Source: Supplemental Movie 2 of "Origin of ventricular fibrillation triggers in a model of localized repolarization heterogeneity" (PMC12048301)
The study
The authors perfuse isolated pig right ventricles and infuse pinacidil (20 µM, an opener of ATP-sensitive potassium channels) into a distal branch of the right coronary artery. This shortens action potentials in a small region (about 1–2 cm²) surrounded by normal tissue. They record spontaneous arrhythmias by optical mapping and pseudo-ECG.

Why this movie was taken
It is an example recording from right ventricle no. 3 around the onset of a spontaneous ventricular fibrillation episode (VF6). The epicardial side is imaged, with contraction uncoupled. Colours show the phase of the optical action potential at each pixel; in the paper's phase maps, blue marks the origin of activation. Single panel; the coloured area is the analysed tissue over a grey camera image. The pinacidil region is not labelled in the frames shown, and the magenta outline and black lines are not explained. The printed clock runs from 0 to 2.997 s, about 1 ms per frame. Optical mapping resolution is 0.39 mm; no scale bar. Signal-to-noise falls during long illumination, so later signals need caution.

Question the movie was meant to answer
Where on the tissue does electrical activity arise around the onset of the episode, and what spatial patterns does it form over time?

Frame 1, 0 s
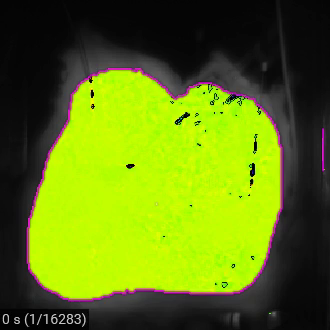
The muscle cells of this pig right ventricular wall are all at nearly the same point in their electrical cycle, so no activation front is crossing the epicardium. The phase is almost uniform out to the tissue margin, which fits a sheet resting between beats, although one frame cannot separate rest from a shared plateau. Small outlined specks, some in short rows, interrupt it; they are probably sites of poor signal rather than excitation.

Normally, inward sodium current depolarizes each myocyte, gap junctions pass the current to its neighbours, and a wave sweeps the wall. Calcium current then sustains the plateau until potassium currents repolarize the cell, which stays refractory until it has largely recovered. Because contraction is uncoupled, the dye reports voltage with little motion.

Pinacidil opens ATP-sensitive potassium channels in one coronary branch's territory, so those cells should repolarize early beside neighbours that are still depolarized. Such a border could let current flow back and re-excite recovered cells, or let a wave block and re-enter; the movie tests where activity begins. No distinct patch of phase marks the treated region here, as expected if all cells are at rest, since shortened action potentials differ from normal ones mainly during repolarization.

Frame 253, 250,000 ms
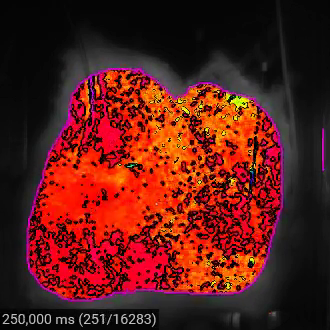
The ventricular wall stays between activations for this quarter of a second. Its myocytes drift together through a slow part of the cycle, and no front passes from cell to cell. Phase advances almost everywhere at once, quickest in the first 40 ms and gradually after that, whereas a conducted upstroke would sweep the wall as a narrow, steep band. Rest between beats probably explains this best, though slow repolarization is possible, and phase calculated from a nearly flat voltage signal can drift without much change in the cells.

The tissue is no longer uniform: areas at the lower and upper left, then one on the right, run ahead of a central band and the lower right corner. These could be regional differences in recovery, but their ragged edges suggest noise around small phase differences, not broken wavelets. None can be assigned to the pinacidil region.

The outlines now look like boundaries between phase steps, so the earlier specks need not all be poor signal.

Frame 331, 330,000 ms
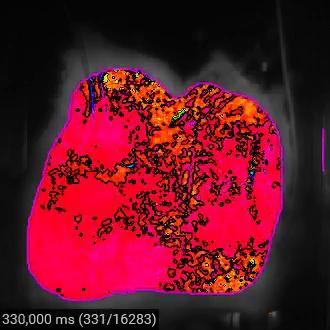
The myocytes still drift through the slow part of their cycle, and no wave has started. Over these 80 ms the areas already ahead, at the lower left, upper left and right, fill in and widen. A separate island appears in the left middle of the wall and merges with the lower-left area. Growth from several places at once, with only a small phase step at each edge, is not what a conducted upstroke would do; in healthy ventricle a front would typically travel several centimetres in this time.

Because the same regions keep leading while the upper centre and lower right corner lag, the differences are probably not noise alone, as I suggested earlier. They could reflect uneven recovery or regional signal drift, and they do not identify the pinacidil territory.

Thin streaks at the upper left, centre and right carry phases like those of activation, but they stay put and recruit no neighbours. They are probably vessels or surface features with poor signal, not origins.

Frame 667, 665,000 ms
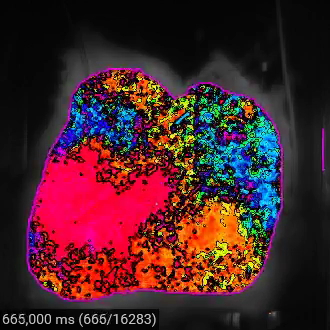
The myocytes now fire, and the rest interpretation from earlier holds: a wave starts at the lower margin, left of the midline, and crosses the wall. That patch alone reaches activation phase by 440 ms; much of the lower and middle wall follows by 500 ms, the upper left and right by 555 ms. Because only the epicardium is imaged, the patch could be a breakthrough from deeper muscle or Purkinje fibres rather than the true source.

Recovery follows a different map. An oblique band in the left middle of the wall is already well into repolarization by 500 ms, its neighbours join it, and by 665 ms a broad area is back at resting phase while the upper left and right remain depolarized. This is probably the pinacidil territory, where open ATP-sensitive potassium channels would cut the action potential short. Its border now sets excitable cells beside depolarized ones, a possible current source for re-excitation, but no second front is clear yet.

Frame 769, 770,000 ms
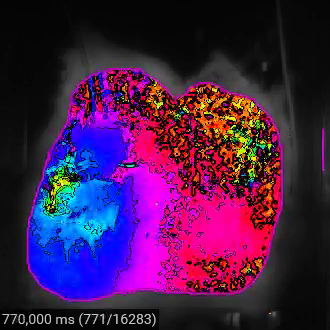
A second activation now starts within the early-recovering region, near the left margin, while the upper right wall is still repolarizing. The early-recovered cells leave resting phase by 710 ms in one patch, which reaches activation phase by about 725 ms, some 300 ms after the first beat began. Activation then spreads outward, reaching the lower margin and part of the upper left wall by 770 ms, while its front advances toward the midline.

This patch differs from the first beat's origin, and no front travels into it across the surface, so it looks like a new focus or a breakthrough from deeper layers. The muscle below it has fully recovered by then and the upper left wall has almost finished, so current from depolarized surface neighbours is a weak explanation for the upstroke itself. Such current could have acted earlier, while the upper left was still depolarized, or from deeper muscle that this view cannot show. No re-entrant circuit is visible.

Cells near the origin are already moving into repolarization by 770 ms, consistent with pinacidil shortening their action potentials. The lower right has regained resting phase and should be excitable; the lagging upper right could slow or block the front.

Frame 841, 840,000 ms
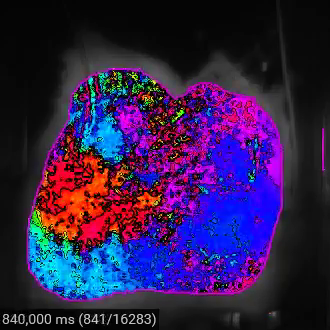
The second activation spreads into the right half of the wall while cells around its origin finish very brief action potentials. By 830 ms activation phase has reached much of the lower right. A patch there leads its surroundings from about 805 ms, so deeper muscle may be exciting the epicardium ahead of the surface front. The upper right is still lagging at 840 ms, consistent with slow conduction into late-recovering tissue. The upper middle is too fragmented to separate block from poor signal.

Recovery begins near the left margin and, from 780 ms, in a separate oblique strip. The two enclose cells that repolarize later, then join by 840 ms into one area near or at resting phase. Cells at the origin complete this cycle in roughly 100 ms. The area overlaps the region that recovered early in the first beat, which strengthens the case for pinacidil territory. Depolarized cells now lie below and above it, so current could flow back into it, but no third activation or complete re-entrant circuit is visible.

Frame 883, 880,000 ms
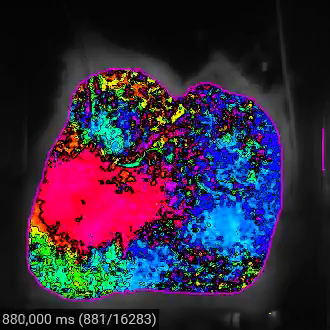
The early-recovering territory finishes repolarizing as one block, while the second activation reaches the rest of the wall. By 870 ms its myocytes are almost uniformly at resting phase, after the last late islands in its centre close; only a few remain near its upper edge. The upper right reaches activation phase by about 860 ms, so its lag was delayed activation rather than lasting block. A lower right patch then leads the right side into later phases, matching its earlier activation.

Repolarized cells now lie beside depolarized ones. Toward the lower left margin, phase grades through repolarization, but along the lower middle and right edges it jumps sharply. This edge barely moves over 40 ms, so it looks like a steep repolarization border, as expected around pinacidil-treated muscle, rather than an advancing front. Current crossing it could re-excite the recovered cells. Their slight phase advance, strongest near the lower edge, might be an early sign, but could be signal drift; no third activation is visible.

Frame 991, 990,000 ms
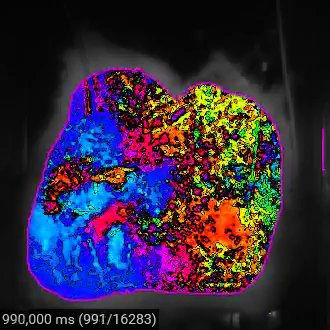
A third activation now arises inside the early-recovering territory while much of the right wall is still repolarizing. Its myocytes leave resting phase together by 920 ms, and two neighbouring interior patches lead at 935 ms. Activation then widens to the lower margin and upper left wall by 970–990 ms, as those areas recover. The steep lower border does not lead, which weakens my earlier suggestion that activation would begin there. The broad, interior start, in roughly the same region as the second activation and about 200 ms later, fits a repeating focus or breakthrough from deeper layers; current from depolarized neighbours could still contribute.

Spread toward the midline lags, probably because muscle there is incompletely recovered. The right side keeps repolarizing, led by its lower patch, with no clear incoming front.

By 990 ms, cells near the left margin and in an oblique band and patch are already late in repolarization, perhaps only 40–60 ms after activating. They lie among depolarized neighbours, a possible substrate for re-entry, but no complete circuit is visible.

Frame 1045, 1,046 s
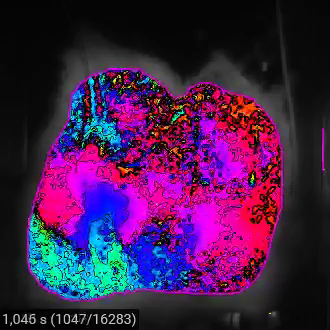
A fourth activation now starts at the lower edge of the early-recovering territory and moves upward into its recovered interior. These cells reach resting phase as one region by about 1.025 s. Those touching the still-depolarized lower-left wall leave it first, reach activation phase by 1.035 s, and the front widens inward by 1.045 s.

This revives the border explanation I had weakened: current from depolarized neighbours probably re-excites muscle that recovered early, although breakthrough from deeper layers remains possible. Phase grades smoothly across the crossing point but jumps abruptly along the border toward the left margin. The front may therefore be turning back from tissue the third activation just excited, as in early re-entry; no full circuit is visible yet. It comes only about 100 ms after the third activation began, which short action potentials would permit.

Meanwhile, the third activation spreads slowly through the lower middle wall. The right side returns to rest, and patches in its upper and lower parts begin leaving it.

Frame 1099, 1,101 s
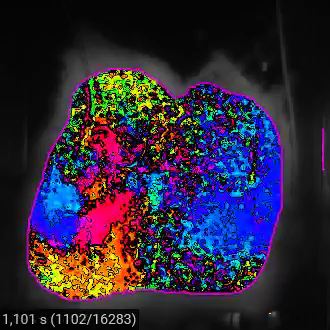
The fourth activation curls through the early-recovering territory, strengthening the case for re-entry. Its front climbs from the lower edge through the interior and splits: one arm heads for the midline, while the other reaches the upper side by about 1.07 s and turns down along the left margin. Cells there, at resting phase when the wave began, are the last in this region to activate, at 1.09–1.10 s. The left arm turns about a single pivot on the lower left border, which shifts inward as the wave rotates. This ordered arc is better explained by conduction around a refractory edge than by breakthrough from below. The lower-left wall stayed depolarized for most of the turn but is now in late repolarization, so it may soon be excitable; the circuit is not yet closed.

Behind the front, a small interior patch recovers from about 1.07 s and widens into a resting-phase core by 1.10 s, only some 50 ms after activating. Open ATP-sensitive potassium channels, plus the rapid rate, could make action potentials this brief.

The lower right activates in order from its midline side at about 1.045–1.055 s to the right margin by 1.09 s, so it is probably excited by conduction from the lower middle wall. The upper right begins as a separate patch near 1.055 s; fragmented phase beside it leaves breakthrough or a hidden path possible.

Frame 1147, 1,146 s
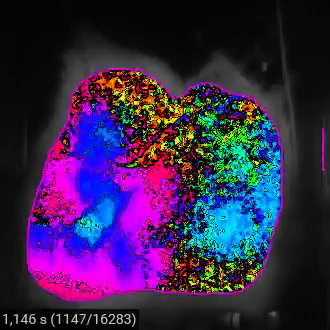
The fourth activation now appears to re-enter the muscle it excited first, giving the best evidence so far of a completed turn. From the late-activating left margin, a tongue enters the recovered core by about 1.116 s, reaches activation phase by 1.121 s and spreads upward and outward as an oblique patch. Continuity with the left-margin cells and a return after about 80 ms favour re-entry, although depolarized neighbours or deeper muscle could also trigger the core. Very early recovery, probably from open ATP-sensitive potassium channels, leaves room for so tight a circuit.

A separate upper-left island activates almost simultaneously and joins the core by 1.146 s, so a breakthrough or second wavelet may contribute. The lower-left wall reaches rest by 1.131 s and then leaves it, with patches activating at the left margin and lower middle. Left-margin cells behind the wave are already near rest.

The right side only moves toward repolarization, so the new activation remains confined to the left.

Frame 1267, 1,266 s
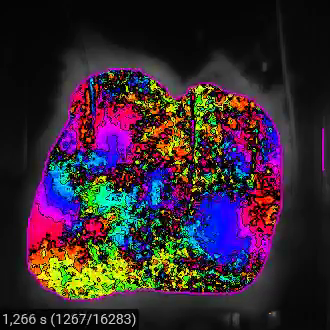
Re-entry now repeats within the early-recovering territory, supporting a sustained circuit. The wave runs into the left margin and excites the last resting pocket there by about 1.19 s. Core cells beside it have meanwhile recovered, and by 1.221 s their lower edge activates again, roughly 100 ms after its previous turn. The front then climbs the interior and divides by 1.246 s: its left arm curves down the left margin by 1.266 s, much the same route as the fourth activation, while a right arm bends toward the midline. Two diverging arms resemble a figure-of-eight, but the right arm's return is lost in fragmented phase, so only the left turn can be followed. Early repolarization, probably from open ATP-sensitive potassium channels, keeps excitable muscle ahead of the wave.

The lower-left wall activates by 1.166 s but stays depolarized through the next core activation, reaching late repolarization only at 1.266 s. It therefore probably follows alternate turns, its longer refractoriness helping to steer the wave.

A lower right patch recovers and activates by 1.266 s, advancing away from the midline. This fits conduction from the left, although fragmented midline phase hides the path and deeper breakthrough remains possible. The wall's regions now fire out of step, as expected when fibrillation develops.

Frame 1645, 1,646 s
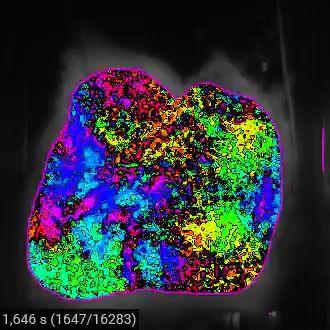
The ventricle now sustains fibrillation, with each region re-firing at its own pace. The lower-left wall activates near 1.325, 1.465 and 1.595 s, every 130–140 ms. The lower right patch fires near 1.425 and 1.570 s, about 145 ms apart, and the upper right near 1.395 and 1.555 s, about 160 ms apart. Longer refractoriness outside the early-recovering territory probably filters faster activity, so that some of it blocks or arrives late.

The early-recovering territory itself breaks into a mosaic: small resting, activating and early-repolarizing patches lie side by side, and several of them cycle every 50–80 ms, about twice as fast as the muscle around them. Such brief, mismatched recovery, probably from open ATP-sensitive potassium channels, would let wavelets break and turn there. The single repeating circuit I described can no longer be followed; it may have split, drifted or been overtaken by breakthroughs. The fragmented midline still hides how left and right connect.

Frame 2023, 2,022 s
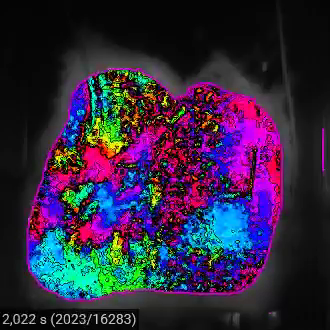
Fibrillation settles into a regional rhythm, with the left wall firing at different moments above and below a faster early-recovering territory. The lower-left wall activates at about 1.725, 1.850 and 1.985 s, every 125–135 ms, and is already repolarizing by 1.771, 1.895 and 2.022 s. An upper-left patch activates near 1.805 and 1.930 s, about 80 ms after the lower left and so a little over half a cycle out of step. A wave turning through the territory could excite each side in turn, or a faster source could conduct to each on alternate turns.

Patches of the territory now cycle every 50–70 ms, about twice as fast as their surroundings, as pinacidil-shortened refractoriness would allow. They shift and stay mismatched, so their circuits remain untraceable here.

The right wall slips gradually behind the lower left. The lower right fires about 15 ms ahead of it near 1.71 s but 10 ms behind near 1.995 s, because its own cycle is closer to 140 ms. Upper and lower right activate together near 1.71 and 1.86 s. By 2.022 s the lower right has activated first and the front has spread outward to the right margin, while the upper right is only leaving rest, which suggests spread from a breakthrough or hidden midline path.

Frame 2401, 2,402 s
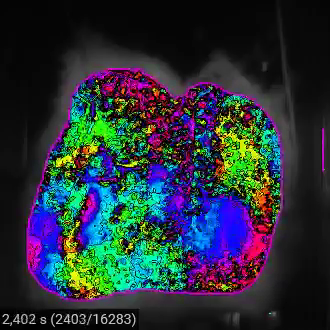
The fibrillating wall keeps its regional rhythm, and each lower-left wave now enters at an inner part of that wall before spreading both ways. Inner muscle activates near 2.105, 2.220 and 2.330 s, while the left margin follows near 2.135, 2.265 and 2.395 s. The delay between them lengthens from about 30 to 65 ms, so conduction toward the margin is probably slowing in incompletely recovered tissue. The upper left fires about half a cycle after the main lower-left wall, near 2.060, 2.190 and 2.330 s.

The lower middle activates near 2.250 and 2.380 s, just before the lower right, which then activates outward to the right margin by 2.290 and 2.420 s. This order favours conduction across the lower midline over repeated breakthrough. The lower right's lag behind the main lower-left wall still grows, from about 15 to 30 ms, so the coupling is not fixed, and the upper midline remains unreadable.

In the early-recovering territory, patches still cycle in roughly 50–70 ms. A broad resting area at 2.277 s is leaving rest along its lower edge, and at 2.402 s a thin pocket is only leaving rest among activated cells. Such pockets, probably opened by potassium-channel-driven early recovery, could let a wave turn, but no circuit can be followed.

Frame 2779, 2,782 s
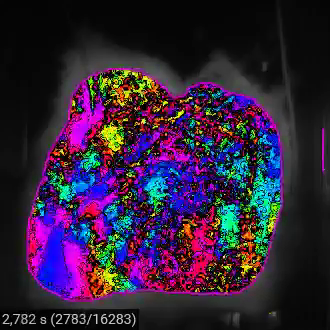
The ventricle keeps fibrillating, but its regions are less well coordinated. The lower-left wall splits into two parts that fire out of step: its outer strip activates near 2.510, 2.645 and 2.780 s, about every 135 ms, while the muscle just inside it fires near 2.455, 2.570 and 2.690 s, about every 115–120 ms. One inner wave creeps toward the lower midline for some 85 ms, from 2.565 to 2.650 s, crossing only a quarter of the wall's width. Such slow spread fits conduction through incompletely recovered muscle.

The right wall also separates. The lower right patch activates near 2.530, 2.635 and 2.770 s, while the right margin keeps to about 150 ms. The upper right activates near 2.510 and 2.720 s, an interval of about 210 ms, longer than before, probably because longer refractoriness delays or blocks some waves.

Muscle near the left edge of the early-recovering territory activates near 2.665 and again near 2.750 s, about 85 ms apart, and other patches there are faster still. These cycles remain shorter than those outside, as open ATP-sensitive potassium channels could allow. The growing mosaic could be wavebreak, but fading dye signal probably contributes, and no circuit can be followed.

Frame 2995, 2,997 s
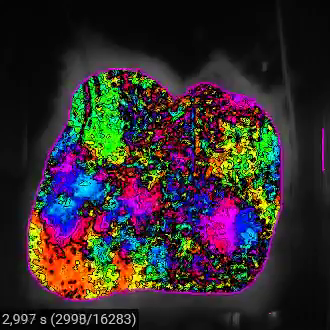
The early-recovering territory still fires more than twice for each activation of the muscle around it. A patch near its left margin activates near 2.84, 2.89, 2.945 and 2.99 s, a cycle of about 50 ms that open ATP-sensitive potassium channels could permit, whereas the lower-left and upper-left walls keep to about 125 ms. The activation near 2.89 s precedes the lower-left wall's near 2.905 s, and the next coincides with the upper-left wall's near 2.945 s. At 2.997 s the territory leads again, and phase grades smoothly from it down to lower-left muscle just reaching rest. This favours my earlier idea that a faster source conducts to each side on alternate turns. The patch changes phase as one unit, so noise is an unlikely cause of the fast rate, but phase does not show how large these depolarizations are, and a circuit cannot be followed.

The lower right patch fires about every 115–120 ms, but its outer side now leads, so activation spreads toward the midline, opposite to earlier. The upper right activates again near 2.910 s, about 190 ms after its last activation, so it remains the slowest readable region. Fibrillation persists at the end; fading signal still clouds the midline.

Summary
In this ventricular wall, sodium current and gap junctions carry each activation, and potassium currents set when myocytes become excitable again. The wall rested until about 0.4 s. A beat then appeared at the lower margin by 0.43 s and crossed the wall by about 0.555 s. A left-sided region stayed depolarized for only about 65 ms, against about 160 ms elsewhere, probably because pinacidil had opened its ATP-sensitive potassium channels. The treated area is unlabelled, but the same region recovers first in the recording of another episode from this ventricle. New activations arose inside this region at about 0.725 and 0.935 s, then at its lower edge at about 1.03 s. The last curled up through the interior and down the left margin, and apparently re-entered recovered muscle by 1.121 s. A similar turn, with a second arm toward the midline, followed at 1.221–1.266 s. From about 1.3 s the region became a mosaic with patches cycling every 50–80 ms, while the surrounding wall fired every 120–160 ms or slower. Fibrillation persisted at 2.997 s, with increasingly fragmented phase.

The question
Largely answered for the onset. The first beat reaches the surface at the lower margin (0.43 s), but the next activations arise within the early-recovering region: near the left margin (0.725 s), in its interior (0.935 s), then at its lower edge (1.03 s). The pattern changes from outward spread to a curling wave (1.05–1.10 s), probable re-entry (1.116–1.266 s) with a figure-of-eight-like split, and a fast mosaic driving or disturbing slower regional rhythms (from about 1.3 s). This agrees with the authors' description of repeated breakthroughs, rotors and figure-of-eight patterns in this zone. Epicardial mapping cannot separate a focus from breakthrough or intramural re-entry. The unlabelled pinacidil region and unreadable upper midline limit localization, and late circuits cannot be followed.

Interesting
1. The start site moves from the interior to the lower edge. For the second and third activations the lower-left neighbours had already recovered, or nearly so; for the fourth they were all still depolarized. So current or re-entry from neighbours fits the fourth better than the first two, which may come from deeper muscle. Moderate confidence in the shift, low in the cause. Test: map with transmural electrodes, and see whether glibenclamide, which blocks these channels, abolishes the border and later beats.

2. The early-recovering region keeps patches cycling every 50–80 ms through fibrillation, about twice the rate of the wall around it, while the upper and lower left walls fire roughly half a cycle apart. One fast source could conduct to each side on alternate turns. Moderate to high confidence in the faster local phase, low in a single source. Test: compare raw voltage with local electrograms and measure regional refractoriness.

3. A lower right patch activates slightly ahead of its surroundings at first (0.805 s), is later crossed outward from the midline side (1.05–2.58 s), and near the end activates from its outer side. Conduction from the left probably explains the middle period, and deeper muscle or Purkinje breakthrough may contribute to the others. Low to moderate confidence. Test: record both surfaces simultaneously, then repeat after ablating endocardial Purkinje tissue.

